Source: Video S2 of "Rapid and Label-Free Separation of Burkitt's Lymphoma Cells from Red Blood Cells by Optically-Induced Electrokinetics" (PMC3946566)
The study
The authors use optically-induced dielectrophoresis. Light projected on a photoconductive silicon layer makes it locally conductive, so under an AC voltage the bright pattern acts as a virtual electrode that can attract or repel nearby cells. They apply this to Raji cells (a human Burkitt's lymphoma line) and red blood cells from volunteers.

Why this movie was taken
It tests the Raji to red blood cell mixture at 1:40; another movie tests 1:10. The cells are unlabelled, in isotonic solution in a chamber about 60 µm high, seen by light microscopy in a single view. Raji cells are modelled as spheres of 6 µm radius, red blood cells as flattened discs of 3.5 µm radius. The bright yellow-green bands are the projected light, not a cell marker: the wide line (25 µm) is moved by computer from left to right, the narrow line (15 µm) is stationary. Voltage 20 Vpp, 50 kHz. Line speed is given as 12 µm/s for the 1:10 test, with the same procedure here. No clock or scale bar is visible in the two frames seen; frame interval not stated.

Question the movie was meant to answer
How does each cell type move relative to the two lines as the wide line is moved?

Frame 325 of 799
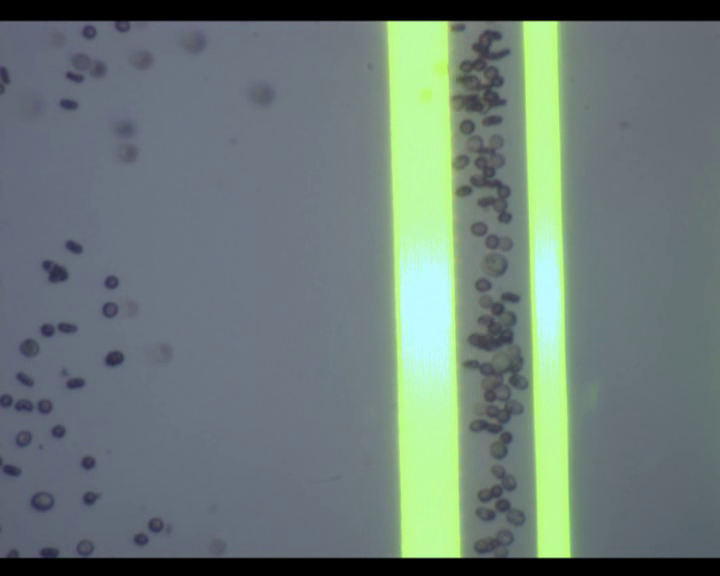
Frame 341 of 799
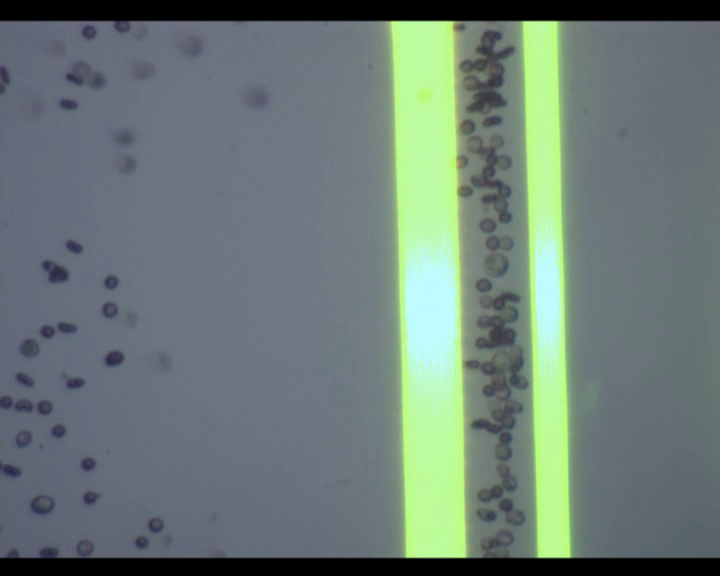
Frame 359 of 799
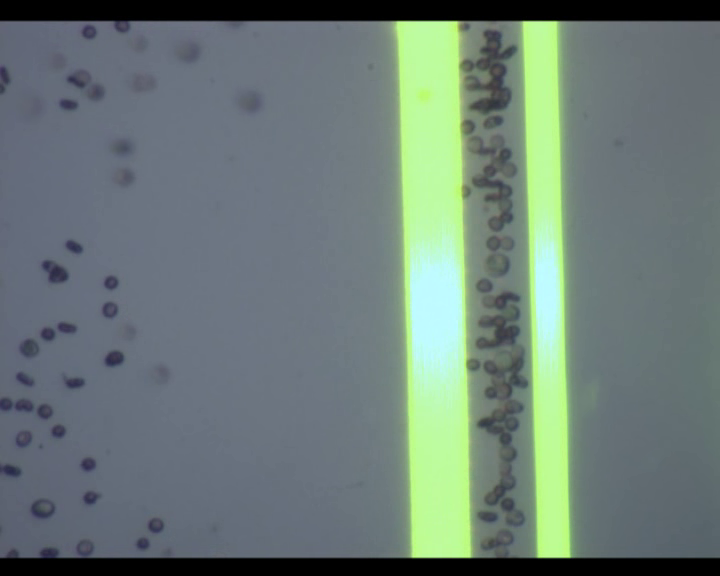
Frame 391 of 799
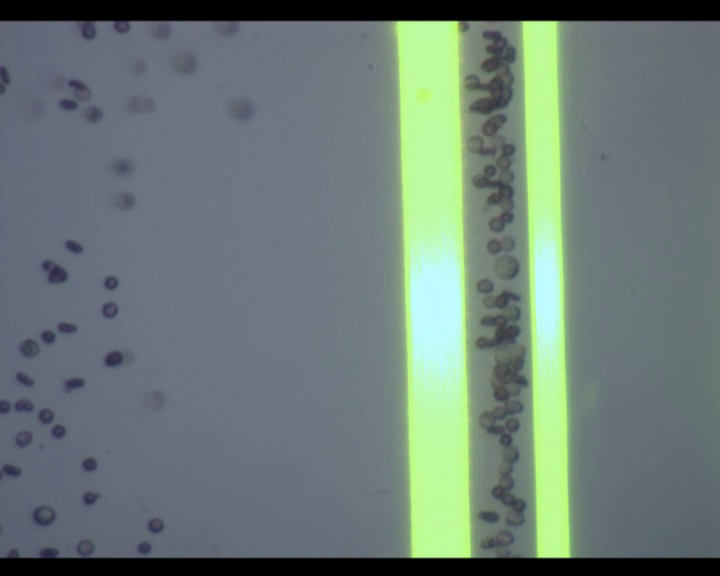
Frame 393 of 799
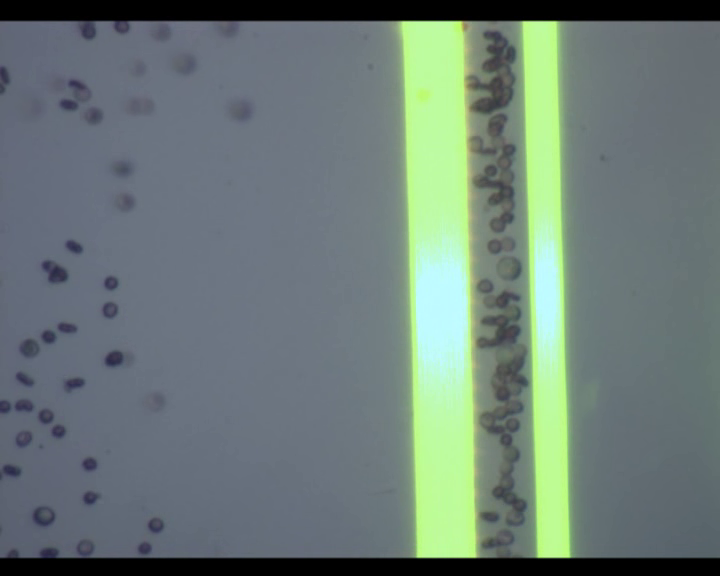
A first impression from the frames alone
Two small non-cell particles move toward the lit lines from opposite sides while blurred cells are driven away. Seen: a faint thin streak behind the wide line travels roughly 40 µm toward its trailing edge over about frames 251-411. In the same area a blurred red cell moves away from that edge (about 206-297). Beyond the narrow line, a speck approaches that line by roughly 20-25 µm (about 320-479) and reaches its edge. Both particles also drift down the line. Distances are scaled from the 25 µm line. The notes read the drift as chamber-wide flow, but one uniform flow cannot carry particles toward both lines from opposite sides. Inference: either small debris undergoes positive dielectrophoresis while intact cells undergo negative, or an electrically or thermally driven roll runs inward at one height and outward at another. A roll would mean that part of the outward motion of cells is fluid drag rather than dielectrophoresis.

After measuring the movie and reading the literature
Specks near light lines hint at rolling fluid
Beside the bright lines, most moving small specks drift in toward the light while most blurred cells drift away, and one speck is seen to do first one and then the other as it comes into focus, which suggests that the liquid turns over beside the light.

What cannot be tested comes first. No part of either movie has free specks with the voltage off, and nothing varies frequency or measures height, so the cause stays inferred. The pattern also fails to repeat on one of the two sides of Video S1.

The observation itself holds. A faint streak behind the wide line travels about 49 µm toward it (f201-409). Its tail may be a compression ghost; its head is real. The speck beyond the narrow line does something the first reader missed: it first moves about 7 µm away, then returns about 20 µm to the line. Meanwhile it changes from a pale blur to a sharp dot, and its drift along the line slows from about 0.8 to 0.1 px/frame. The simplest reading is that it went out high in the chamber, sank, and came back near the floor.

Counting tracks in both movies, small specks went in 17 times and out 6 times of 52, the rest neutral or static. Blurred cells went out 12 times and in once of 17. The split is clear on both sides of the main movie's lines and behind the wide line in S1. Right of S1's narrow line it is absent: specks 2 in, 3 out of 11. Focused cells, which should feel any floor flow, are evenly split at 6 in and 6 out of 26, with 11 static. Near a line, cells are also pushed outward and many may be stuck, so this does not refute a roll, but it does not support one either.

Two single cases favour flow over the idea that debris is attracted and cells repelled: the speck that reverses, and one intact, focused red cell in S1. That cell is first pushed out and then creeps inward for over 400 frames, while a much smaller speck nearby goes the same way at similar speed (0.19 and 0.27 px/frame). Dielectrophoresis should treat two bodies of such different size very differently.

The source paper models electroosmotic and electrothermal flow and puts electroosmosis near 10 µm/s at 50 kHz (Fig 5), close to the 4-9 µm/s measured for the streak. It concludes that dielectrophoresis dominates and reports no flow pattern. Rolls at electrode edges that carry small particles are established (PMC3988152; PMC8306084), and flow around the light image was suggested for a similar chip (PMC3540069).

This is probably a visible example of a known effect. Its value is a caution that some cell transport here may be drag; how much is unknown.

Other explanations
1. Small debris drawn by positive dielectrophoresis, cells repelled. For: 17 of 23 specks with net motion go in, 12 of 13 moving blurred cells go out, and focused cells show no net direction. Against: one speck moves out, then in; one intact red cell moves in; one speck/cell pair has similar speed. As the main cause 0.15; a contribution close to the edge is not excluded.

2. Uniform chamber drift alone. It exists along the line but cannot bring particles in from both sides or give opposite motion side by side. 0.02.

3. Compression or tracking artefact. The streak's tail perhaps; the heads move smoothly for over 200 frames. 0.03.

4. Convection from light heating without voltage: same roll shape, not testable here. About 0.1, counted inside the roll reading.

5. A red cell near its modelled 65-70 kHz crossover feeling positive dielectrophoresis (Fig 5). Could explain the one S1 red cell but not its first outward push or the equal-speed speck. 0.05.

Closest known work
Nearest: PMC3988152 (passages opened): ACEO and electrothermal rolls at electrode edges; small particles follow the rolls while larger cells rotate near the dielectrophoretic crossover. Same mechanism and size split; differs in not using a moving light line. What is left as new is only the visible instance in this light-line cell-sorting movie.

PMC3540069 (opened): similar opto-electrokinetics chip; suggests electrothermal flow around the light image that repels cells. Here floor specks move inward; no tracer evidence in the passages read.

PMC8306084 (passages opened): simulation of a light-actuated ACEO vortex at the light/dark boundary. It cites Chiou 2008 on light-actuated ACEO (not opened).

PMC12514429 (passages opened): side-view imaging of ACEO vortices between top and bottom metal electrodes.

PMC10276874 (passages opened): laser-driven electrothermal vortex. PMC13305033 (passages opened): review listing ACEO and ACET in optoelectronic tweezers.

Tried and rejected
- Voltage-off control from the opening frames: no free tracers, so it cannot separate light heating from electric flow.
- Tracks hugging the line edges were mostly glare artefacts and were excluded.
- My hand tally of 10 of 12 inward specks was replaced by a thresholded count, 8 of 11.
- Focused cells as a test of inward floor flow: evenly split, 6 in and 6 out of 26; does not support the roll as a group.
- Right side of S1: no inward preference; kept as a non-repeat.
- Main-movie frames after f725, when the wide line sweeps back, were left out of the counts.
- Separating drag from dielectrophoresis in cell motion: not possible without height.

